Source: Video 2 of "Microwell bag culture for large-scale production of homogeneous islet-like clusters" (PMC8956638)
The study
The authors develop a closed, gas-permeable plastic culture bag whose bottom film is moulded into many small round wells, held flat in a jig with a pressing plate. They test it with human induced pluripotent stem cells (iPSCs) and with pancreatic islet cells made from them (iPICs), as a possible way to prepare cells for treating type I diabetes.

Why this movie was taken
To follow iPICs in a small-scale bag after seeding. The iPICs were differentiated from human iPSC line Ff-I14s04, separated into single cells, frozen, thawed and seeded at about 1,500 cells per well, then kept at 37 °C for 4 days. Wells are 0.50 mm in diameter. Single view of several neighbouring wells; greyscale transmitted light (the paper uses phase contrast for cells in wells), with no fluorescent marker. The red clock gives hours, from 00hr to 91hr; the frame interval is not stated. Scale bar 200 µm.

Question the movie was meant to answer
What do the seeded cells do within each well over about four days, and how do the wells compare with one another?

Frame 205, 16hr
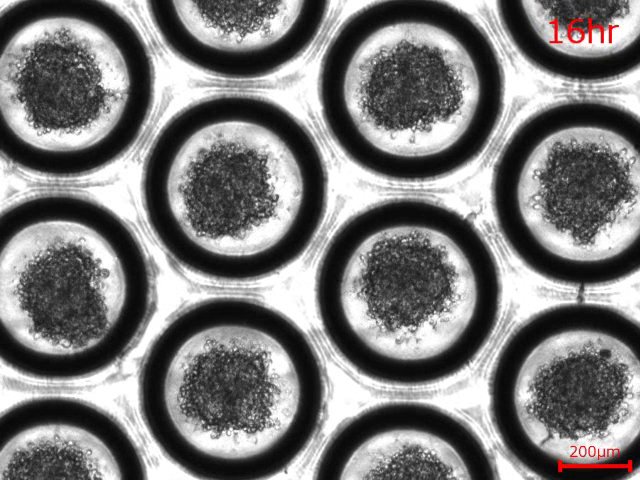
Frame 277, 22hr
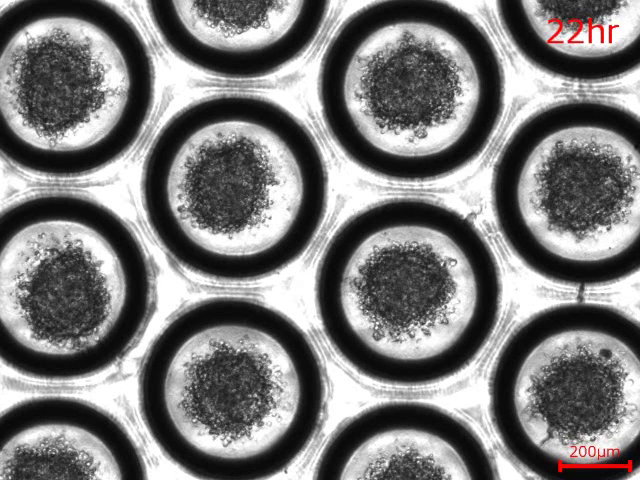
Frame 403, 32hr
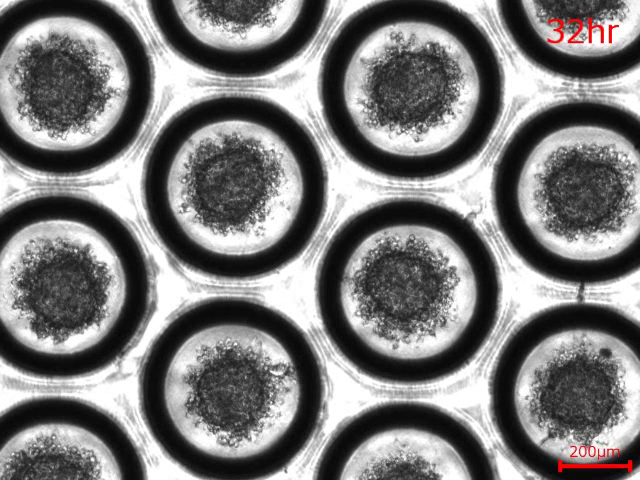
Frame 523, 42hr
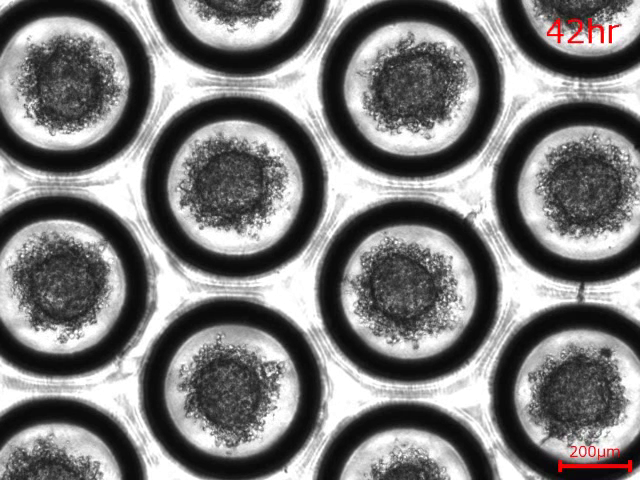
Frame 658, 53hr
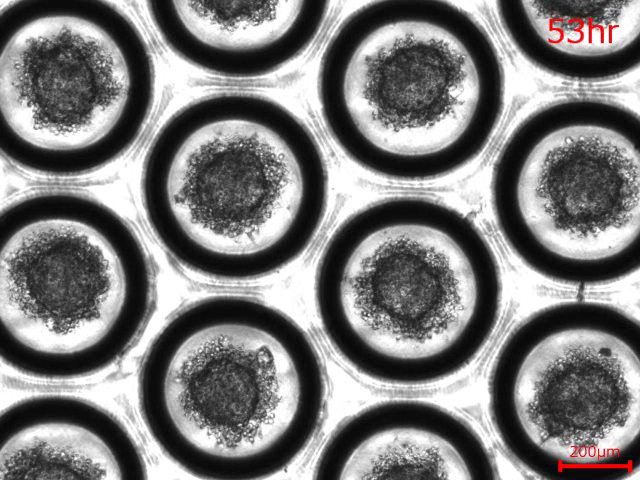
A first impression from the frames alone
Core opacity reverses: interiors grow paler to about 48 hr, then darken in every well until 91 hr. Seen: core interiors lighten between about 16 and 48 hr, then darken from about 54 hr in all wells while the clear margin keeps its brightness and core width stays near 200 µm. Inference: a simple lamp change would also alter the margin, so thickness, packing or cell contents probably changed. The first phase could be cells merging contacts and scattering less light. The second could be rounding upward, granule or pigment build-up, or decline at the centre. The shared timing suggests either an intrinsic programme or a bag-wide cue such as nutrient depletion.

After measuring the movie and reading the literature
Islet cell clusters pale, then darken centrally
In one culture bag, all eight measured clusters of lab-made islet cells let more light through from about 16 to 50 hours and then less until 91 hours, mostly in the middle; a second bag showed the darkening (seven of seven wells) but not the paling.

The cause of this change could not be tested: no height, death stain, oxygen reading, empty well or through-focus series exists in these movies. What follows is sure as a brightness measurement and inferred as biology.

The first reader saw clusters grow paler until about 48 h and then darker until 91 h. The pixels agree in eight of eight wells. Cores fell to about 60 grey levels at 16 h as loose cells gathered, rose to 77 at 50 h and fell to 59 by 90 h, while the clear margin stayed near 206-211 and the black plastic near 14. The peaks spread from 39 to 58 h, so the timing is shared only loosely.

Focus was the serious threat. The sharpness of the wells' inner wall follows core brightness over the slow trend (r = 0.98), though hardly after detrending (0.12). The movie supplies a test: a refocus just before the end blurs the wall about twice as much as the drift from 52 to 91 h, yet the cores change by about one grey level, against a fall of about 18. Focus does not explain the darkening. It is less firmly excluded for the paling, because the step tests one direction.

A second bag, with smaller wells, repeats the late darkening in seven of seven wells with steady focus, steeper after 44 h in six. None shows a pale phase. The reversal therefore rests on one bag.

The late change is central. The 12-18 px zone darkens more than the 26-30 px zone in eight of eight wells; near the rim the average change is nil, though one well is an exception, and the innermost spot varies widely. This speaks against medium colour.

The likeliest reading is geometric: joined cells scatter less, then the cluster rounds upward and packs, lengthening the light path at its centre. In forming tumour spheroids a dark core appears at a given height. Against this, those spheroids are taller, the profile here is more central than a uniformly denser ball gives, and the second bag skipped the paling. Early central stress remains a real rival: oxygen gradients are modelled at this size, and dark cores can match necrosis elsewhere. Day-4 cells kept endocrine markers and core texture shows no break, but neither measures viability.

The paper does not report opacity; Fig 4B clusters look darker in the middle. I call this a real, modest, new case of a known kind. Side-view height and a death stain at 24, 50 and 91 h would settle it.

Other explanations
1. Central decline (hypoxia, stress or necrosis), about 28%. For: centre-weighted, late, in both bags; an oxygen gradient is modelled at 150 µm; brightfield darkness correlates with necrosis in tumour spheroids. Against: gas-permeable film next to the cells and endocrine markers kept at day 4 (not a viability test; only 33% of seeded cells were recovered, which the authors put down to loss of non-target cells); core texture similarity changes smoothly, 0.71 at 48 h to 0.74 at 88 h; the change in Video 3 is broader, reaching 24-30 px (55.4 to 42.7). Untested: no death stain.
2. Granule, zinc-insulin or pigment build-up, about 10%. For: endocrine cells in zinc-containing medium. Against: would be expected in the rind too, which did not darken. Untested: no marker.
3. Loose cells or debris over or under the core, about 6%. Against: smooth and alike in 8 of 8 wells, surroundings flat. Untested: no depth information.
4. Focus drift, about 5% for the darkening. For: r = 0.98 slow correlation. Against: the larger refocus hardly changes the core; Video 3 darkens with flat focus. For the paling, focus is less firmly excluded (about 15%), since the step tests one direction and no second bag repeats the paling.
5. Lamp, exposure or medium colour, about 1%: margin, plastic and film stay flat.
The shared clock (intrinsic programme or nutrient depletion) cannot be tested: all wells share one bag and seeding time.

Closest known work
PMC11820107 (opened), nearest: forming DU 145 tumour spheroids in agarose wells develop a dark core at 20-33 h at the higher seeding numbers and later at lower ones, at a height of about 250 ± 15 µm. Same: late dark core in bottom view during aggregate formation. Different: larger tumour clusters; no preceding pale phase in the passages read. What is left as new: the pale interval before darkening, seen in one of two bags, and the measured course in hardly dividing iPSC-derived islet cells.
PMC13577338 (opened): darker brightfield core correlates with necrotic staining; weaker in one of two cell lines; not a formation time course.
PMC5568442 (opened): oxygen gradient and central necrosis in human islets; no brightness time course in passages read.
PMC4549034 (opened): INS-1E islet-type aggregates in microwells reach stable size by 2 days; no opacity result in passages read.
PMC6023212 (opened): microwell aggregation monitoring; intensity used for segmentation in passages read.
PMC13347032 (opened): spheroid mean intensity and texture over 48 h; no pale-then-dark cycle in passages read.
PMC9712283 (opened): human islets in microwells; no opacity result in passages read.

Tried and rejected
Lamp or exposure: margin, plastic and film flat. Stage drift: under 0.4 px. Focus: strong slow correlation found, then tested with the end refocus step and with Video 3; rejected for the darkening, not fully for the paling. Duplicate frames removed. Uniform-ball absorbance fits only roughly. A sharply bounded hypoxic zone was not accepted: Video 3 has a broader profile and the very centre varies between wells. Abrupt death event: no break in texture similarity. Two literature searches on optical density and on islet reaggregation returned mostly unrelated papers, so absence from print is not established.

